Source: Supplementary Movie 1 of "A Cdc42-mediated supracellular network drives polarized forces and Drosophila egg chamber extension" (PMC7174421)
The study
The authors image the epithelium of follicle cells that surrounds the germline cyst in the Drosophila egg chamber, during the stages when the chamber elongates (about stages 9 to 10). They use genetics, light-controlled proteins and laser cuts to ask what the small GTPases Cdc42 and Rho1 do in the actin and myosin network at the basal side of these cells.

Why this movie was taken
It is the wild-type reference for two companion movies of cells expressing dominant-negative Cdc42 or dominant-negative Rho1. It shows one representative wild-type follicle cell, with parts of neighbouring cells at the edges, in a dissected, live egg chamber. The grey signal is MyoII-mCherry (tagged myosin II regulatory light chain); brighter means more myosin II. Live imaging was confocal, at a basal plane about 1 µm inside the cell. Single panel; the printed clock runs from 00':00" to 14':30", 30 frames, so about 30 s apart. Scale bar 5 µm. The exact stage and the direction of the egg chamber axes in this view are not stated.

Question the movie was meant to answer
How does the basal myosin II signal of a wild-type follicle cell behave over about 15 min, in amount and in position?

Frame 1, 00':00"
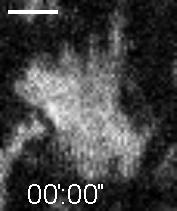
The follicle cell at the centre is loaded with myosin II across most of its basal cortex, so it is probably in or near a high-contractility phase, though one frame cannot say whether myosin is rising or falling. Follicle cells form a single-layered epithelium around the germline, their basal faces resting on basement membrane. In other work on these stages, each basal surface carries parallel actin bundles running across the egg chamber's long axis. Rho1, through Rho kinase, promotes phosphorylation of the myosin regulatory light chain, and myosin II then assembles on the actin and pulls. Myosin there rises and falls over several minutes, and this periodic tension helps restrain the chamber's girth so that it lengthens.

Here myosin fills a broad medial domain and is densest along one margin, beside a narrow dark gap separating it from a neighbour's myosin. At the end opposite the clock it breaks into a few parallel prongs, probably marking the stress-fibre direction, although actin is not labelled. The finer, evenly spaced stripes at the clock-side end are less trustworthy, because so regular a pattern is probably partly an image artefact. The visible parts of neighbouring cells hold much less myosin apart from a band in one, which suggests that cells are not all in the same phase. The next minutes will test whether this cell's myosin changes in amount, shifts position, or both.

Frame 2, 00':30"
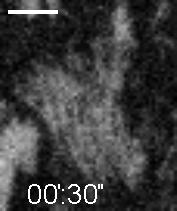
The central cell is losing basal myosin II while its neighbour gains it. In 30 s the broad medial domain has dimmed and the dense margin has lost most of its excess, leaving a patchier, streaked network. In the adjacent cell, across the dark gap, the narrow band has broadened into a dense patch. These opposite changes argue against bleaching or a uniform focus shift, though a slight tilt of the tissue could contribute. They also support the idea that the cells are in different phases.

The loss is uneven: toward one end of the central cell a streak has thickened and brightened, although it may partly belong to a neighbour. Myosin is probably leaving the medial network as myosin phosphatase outpaces Rho kinase and filaments disassemble, while assembly continues locally along some actin bundles. Whether any myosin slid toward that end cannot be told at this interval. A single step also cannot establish a cycle.

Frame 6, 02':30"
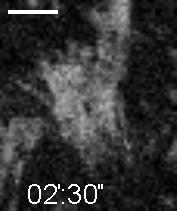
The central cell has passed a low and is rebuilding basal myosin II, while the neighbour across the gap has completed a rise and fall. The neighbour's patch peaked around 01'00", then faded to a dim remnant by 02'30". The central cell kept dimming until about 01'30", when its medial signal was less than half of its starting value, then regained myosin in spots along the gap-side margin before filling in medially. This second opposite change strengthens the case for separate phases and against bleaching.

The recovered myosin occupies a different footprint. The wide shoulder and the far end near the clock have lost signal, while the middle is denser and the band at the opposite end is broader. Position is therefore changing along with amount. In other work on this epithelium, Rho1 activity stays steady at the basal junctions while Rho kinase rises about a minute before myosin and phosphatase follows about a minute after, and myosin exchanges with the cytoplasm rather than diffusing along the cortex (PMC5865161). Renewed Rho kinase activity is therefore probably assembling filaments in the middle while they disassemble at the far end, but contraction of the basal surface drawing the network inward could contribute. Without a membrane marker these cannot be separated.

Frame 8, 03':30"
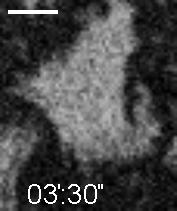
The central cell is in a strong assembly phase, and its basal myosin II now spreads outward as well as intensifying. By 03'00" the medial network has filled its holes and begun to merge with the band at the end opposite the clock. By 03'30" the two form one dense, nearly continuous sheet, which also reaches out into the shoulder and back toward the clock-side end. Signal grows across the sheet without an obvious matching loss elsewhere in the cell, so Rho kinase is probably driving recruitment of new filaments from the cytoplasm. Sliding of existing myosin or inward contraction alone would not explain this wider footprint.

A lobe also forms beyond a dark cleft on one flank, from faint spots at 03'00" to a clear patch at 03'30", joined to the sheet at its clock-side base. It could be this cell's own cortex or a neighbour starting a rise. The clock-side neighbour also brightens modestly from its low near 03'00", so a small focus change may add to the gain, but adjacent areas that stay dark argue against it as the main cause.

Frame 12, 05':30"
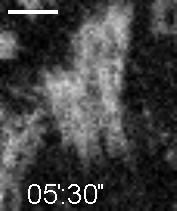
The central cell has crested and is now disassembling its basal myosin II, most of the loss coming in the last minute. Myosin peaked at 04'00" and stayed high at 04'30", two and a half to three minutes after the earlier low, consistent with the several-minute rhythm known from other work. The decline began at the edges: the shoulder tip, the clock-side corner under the lobe, and the lobe itself, which was faint by 05'00" and almost gone by 05'30". Because the lobe merged broadly with the sheet at the peak, it was probably this cell's own cortex, though a neighbour remains possible.

By 05'30" the medial sheet has opened into parallel streaks, suggesting that myosin persists longest along actin bundles while the network between them clears. Phosphatase activity probably now exceeds Rho kinase activity, starting at the edges. Inward contraction could also help narrow the footprint.

The clock-side neighbour has meanwhile gone through its own rise, from its low near 03'00" to a crest near 05'00". The two cells were therefore high together around 04'00" to 05'00", so their earlier opposition was not a fixed relation. Two other neighbours brighten as the central cell fades, which argues against bleaching or a whole-field focus drop.

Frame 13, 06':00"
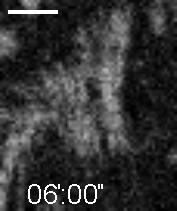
The central cell's basal myosin II is falling quickly, and the loss has spread from the edges to much of the sheet. In 30 s the broad shoulder has faded to a patchy mesh and the side of the sheet nearest it has lost about a third of its signal. The end opposite the clock has lost nearly half, thinning to a faint streak on the shoulder's flank. A medial hole has deepened, while a streak along the opposite flank loses only about a fifth and keeps more signal over most of the cell's length.

That streak stays in place and does not brighten as the rest dims, so net filament disassembly, probably from phosphatase outpacing Rho kinase, explains the loss better than myosin sliding into it. Its persistence fits the idea that myosin is held longest along actin bundles, although actin is unlabelled. The neighbours dim a little too, the one near the clock now showing a narrower, curved band, so a small focus drop may add to the general fading. It would not explain why the far end and the shoulder side lose so much more than the streak.

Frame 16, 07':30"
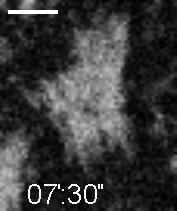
The central cell has turned from disassembly to a second assembly phase, rebuilding basal myosin II into a dense sheet. Its signal bottomed near 06'30", when the shoulder and medial network were dim but the long flank streak remained. By 07'00" the streak and patches in the shoulder brightened, and by 07'30" the mesh filled in, closing most of the medial hole and largely absorbing the streak. The lows near 01'30" and 06'30" suggest a period of about five minutes.

Net gain over a wide footprint again favours filament recruitment, probably driven by Rho kinase, over sliding alone. The surviving streak may have provided assembly sites, but the shoulder brightened too, so growth did not spread only from it.

The clock-side neighbour meanwhile lost the part of its band nearest the shoulder and gained a broad patch farther away, so its myosin is redistributing as well. Patches in other neighbours faded, arguing against a uniform focus gain.

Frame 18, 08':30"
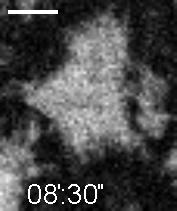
The central cell is completing its second assembly phase, carrying basal myosin II into a dense, nearly continuous sheet. By 08'00" the remaining medial holes had mostly closed, and by 08'30" the separate streaks had merged, the notch at the clock-side end had largely filled and the shoulder had extended into a solid point. The tips at the clock-side end gained little ground, so growth is uneven. A denser and wider sheet again suggests recruitment of new filaments, probably driven by Rho kinase, more than sliding.

Across a dark cleft on the flank opposite the shoulder, a patch rose from a few spots at 07'30" to a broad domain within a minute. It appears near where the earlier lobe formed, about five minutes later, and again after the medial sheet had already begun to fill. At 08'30" only faint bridges link it to the sheet, so whether it is this cell's own cortex or a neighbour's stays open, though its return at the same place and phase favours this cell. Regions between and beyond them stay dark, which argues against a uniform focus gain.

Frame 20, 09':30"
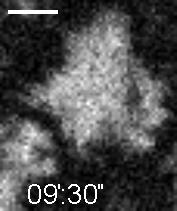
The central cell is at the crest of its second pulse, and its basal myosin II is now shifting within a sheet whose total changes little. By 09'00" myosin had partly filled the cleft, joining the flank patch to the sheet at both ends. By 09'30" the patch stayed dense and a bright spot had formed at its clock-side tip, while the shoulder tip and the clock-side edge between the tips had thinned. Local assembly at one flank with early disassembly elsewhere is probable, though flow cannot be excluded.

The merger, about five minutes after the earlier one, makes the patch probably this cell's own cortex. By contrast, the gap facing the clock-side neighbour stays dark even as that neighbour assembles a dense network up to it, so it probably marks the cell boundary. The two cells are again high together, as they were around 04'00" to 05'00", so their phases are not fixed in opposition.

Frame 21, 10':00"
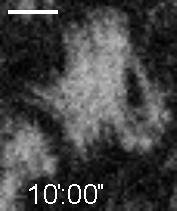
The central cell has passed its second crest and is beginning to disassemble basal myosin II, fastest at its edges and in the cleft, while the medial sheet dims but stays continuous. In 30 s the shoulder has thinned to faint streaks and lost over a third of its signal, the cleft has reopened as a dark hole, and the flank patch has narrowed to a curved band; the medial core has lost only about a fifth. The link between that band and the sheet at the clock-side end persists, with two bright spots where myosin is retained or still assembling. Phosphatase is therefore probably overtaking Rho kinase locally rather than evenly across the cortex, although contraction out of the cleft could help open it.

The clock-side neighbour dims by about as much as the medial core and both look smoother, so a slight focus change may exaggerate the overall loss, but it would not selectively clear the cleft and shoulder. The crest, at 09'00" to 09'30", comes about five minutes after the first, consistent with the period estimated from the lows.

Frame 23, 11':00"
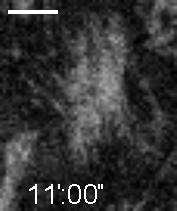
The central cell is in the main disassembly phase of its second pulse, and its basal myosin II is being lost from the edges toward the middle. By 10'30" the shoulder and curved flank band had faded and the end opposite the clock had begun to split. By 11'00" the band is a thin thread, its two clock-side spots have gone, and the medial sheet has opened into two broad, roughly parallel streaks. The brighter one lies on the flank away from the shoulder, about where a streak outlasted the first pulse, so myosin may be held longest on the same actin bundles each cycle. The surviving streaks do not brighten as the rest clears, which favours filament disassembly, probably phosphatase outpacing Rho kinase, over inward flow.

The clock-side neighbour also loses its gap-side myosin, keeping a narrow band farther away. Another neighbour, past the end opposite the clock, shows a ring-like patch at 11'00". It is clear in this one frame only, so it is no more than weak evidence against a whole-field focus drop.

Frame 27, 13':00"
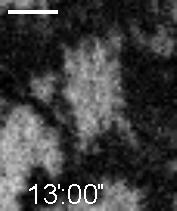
The central cell has passed a third low and begun another assembly phase. Its basal myosin II dimmed to two thin streaks by 11'30" and stayed low at 12'00", then filled in between them from 12'30" and formed a compact medial block by 13'00". The two streaks were about equally bright at the low, so the earlier preference for the one away from the shoulder did not last. Lows near 01'30", 06'30" and 11'30"–12'00" support a roughly five-minute rhythm. The footprint differs again: the flank band is gone, and the shoulder returns as a separate patch on the central cell's side of the boundary gap.

The clock-side neighbour started earlier, broadening its band from 11'30" and extending a lobe along the gap while the central cell was still low. This spread with net gain favours filament recruitment, probably driven by Rho kinase, over sliding alone. The persistently dark gap supports its reading as a cell boundary. The ring-like patch in the other neighbour had faded by 11'30", and signal there recovered only by 13'00".

Because several cells brighten and the gaps sharpen together in the last 30 s, better focus probably exaggerates that step, but not the gradual rise before it.

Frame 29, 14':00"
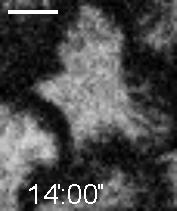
The central cell is nearing the top of its third assembly phase, with basal myosin II first filling in and then spreading. By 13'30" the separate shoulder patch had fused with the medial block, whose streaks merged into a dense sheet. By 14'00" the core gained little more density, but myosin extended into a tapered cap at the end opposite the clock and a thicker limb at the clock-side end, while the shoulder tip had already begun to draw back. The footprint still widens overall, and the gains are far from the shoulder tip, so filament recruitment, probably driven by Rho kinase, is again favoured over sliding or inward contraction alone.

Fine streaks also fan out from the flank opposite the shoulder, near where the lobe and later patch formed. A third appearance at roughly five-minute spacing, again after the medial block had filled, suggests a recurrent assembly site, probably in this cell's own cortex.

The clock-side neighbour stays high, but its edge has drawn back and the boundary gap has widened. A patch beyond its clock-side end fades, so a uniform focus gain does not explain the spread.

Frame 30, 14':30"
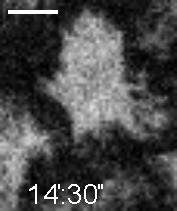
The central cell is at or near its third crest, with basal myosin II redistributing rather than clearly rising in total. In 30 s the medial sheet has evened out, filling holes toward the end opposite the clock, while the shoulder tip has thinned further and the tapered cap has drawn in slightly. On the opposite flank, the fine streaks have thickened into a patch joined to the sheet. Late flank assembly with early shoulder loss also marked the crest near 09'30", so this spatial order may recur, probably through local differences in Rho kinase and phosphatase activity, though flow remains possible.

The clock-side neighbour, which began assembling earlier, is already losing myosin from its gap-facing edge. The central cell's facing edge barely moves, so the wider gap now includes cleared neighbour cortex, not just the boundary. These opposite changes argue against bleaching or a uniform focus drop.

Over the movie, three lows and two complete crests lie about five minutes apart, and a third crest is being reached as recording stops, so myosin oscillates in amount while its footprint shifts within each pulse.

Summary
The central follicle cell repeatedly assembles and disassembles myosin II at its basal cortex. In other work at these stages, Rho kinase activates myosin on parallel basal actin bundles, phosphatase reverses this, and the periodic tension helps the egg chamber elongate. Rho1 is needed upstream, but its junctional activity stays steady through each cycle while Rho kinase leads myosin by about a minute and phosphatase trails it (PMC5865161). None of these regulators, nor actin, is labelled here.

The cell starts high at 00'00", falls to a low near 01'30", and crests around 04'00"–04'30". It is low again near 06'30", crests around 09'00"–09'30", reaches its lowest total at 11'30"–12'00", and is at or near a third crest by 14'30". In each rise, patches and streaks fill into a medial sheet that then spreads toward its edges. In the two falls after the crests, the shoulder tip, flank and clock-side edge clear first and the medial sheet opens into streaks last. Net gain over a wide area favours recruitment, and loss without matching gain favours disassembly, though flow and basal contraction may contribute. Neighbouring cells pulse on their own schedules.

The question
Basal myosin II oscillates in amount with a period of about five minutes, and its footprint changes within and between pulses. The amount is answered clearly for this cell within its three lows and two complete crests: medial signal swings about two- to threefold between low and crest. In the companion movie, the dominant-negative Rho1 cell shows no comparable repeating cycle, so these swings are not inherent to such imaging. Position is answered partly. Myosin reaches the shoulder, flank and both ends near crests and retreats to medial streaks, and the sheet is differently shaped at 03'30", 08'30" and 14'30". Without a membrane marker or faster sampling, flow, local turnover and changes in basal area cannot be separated.

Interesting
A flank patch appears late in each rise (03'30", 08'00"–08'30", 14'00"), about half a minute to a minute after the medial sheet fills. Recurrence is fairly certain, but its ownership by the central cell is only probable; the filled cleft at 09'00", beside a neighbour gap that stays dark, supports it. This middle-to-edge order contrasts with the Rho kinase flow reported from junctions inward (PMC5865161), so activator and myosin may be ordered differently in space. Image a Rho kinase reporter with myosin and a membrane marker, sampling every few seconds.

Streaks on about the same flank outlast much of the first two falls (06'00"–06'30", 11'00"), so stable actin bundles or adhesions may retain myosin and seed the next pulse. I am unsure of this, because by 11'30" a second streak nearer the shoulder is just as bright. Image F-actin and an adhesion protein together with myosin, then cut the streak by laser or locally inhibit Rho kinase.

The clock-side neighbour crests near 01'00", 05'00", 09'30" and 13'30", about every four minutes, against about five in the central cell. The pair therefore drifts from opposition (00'30"–02'30") to being high together (04'00"–05'00" and 09'30") to the neighbour leading (11'30"–14'30"). This suggests independent oscillators with different periods, in line with reports that these cells pulse asynchronously (PMC7961075), although weak coupling is not excluded and only part of the neighbour is in view. Cross-correlate many neighbouring pairs, and activate Rho1 by light in one cell while recording its neighbours.

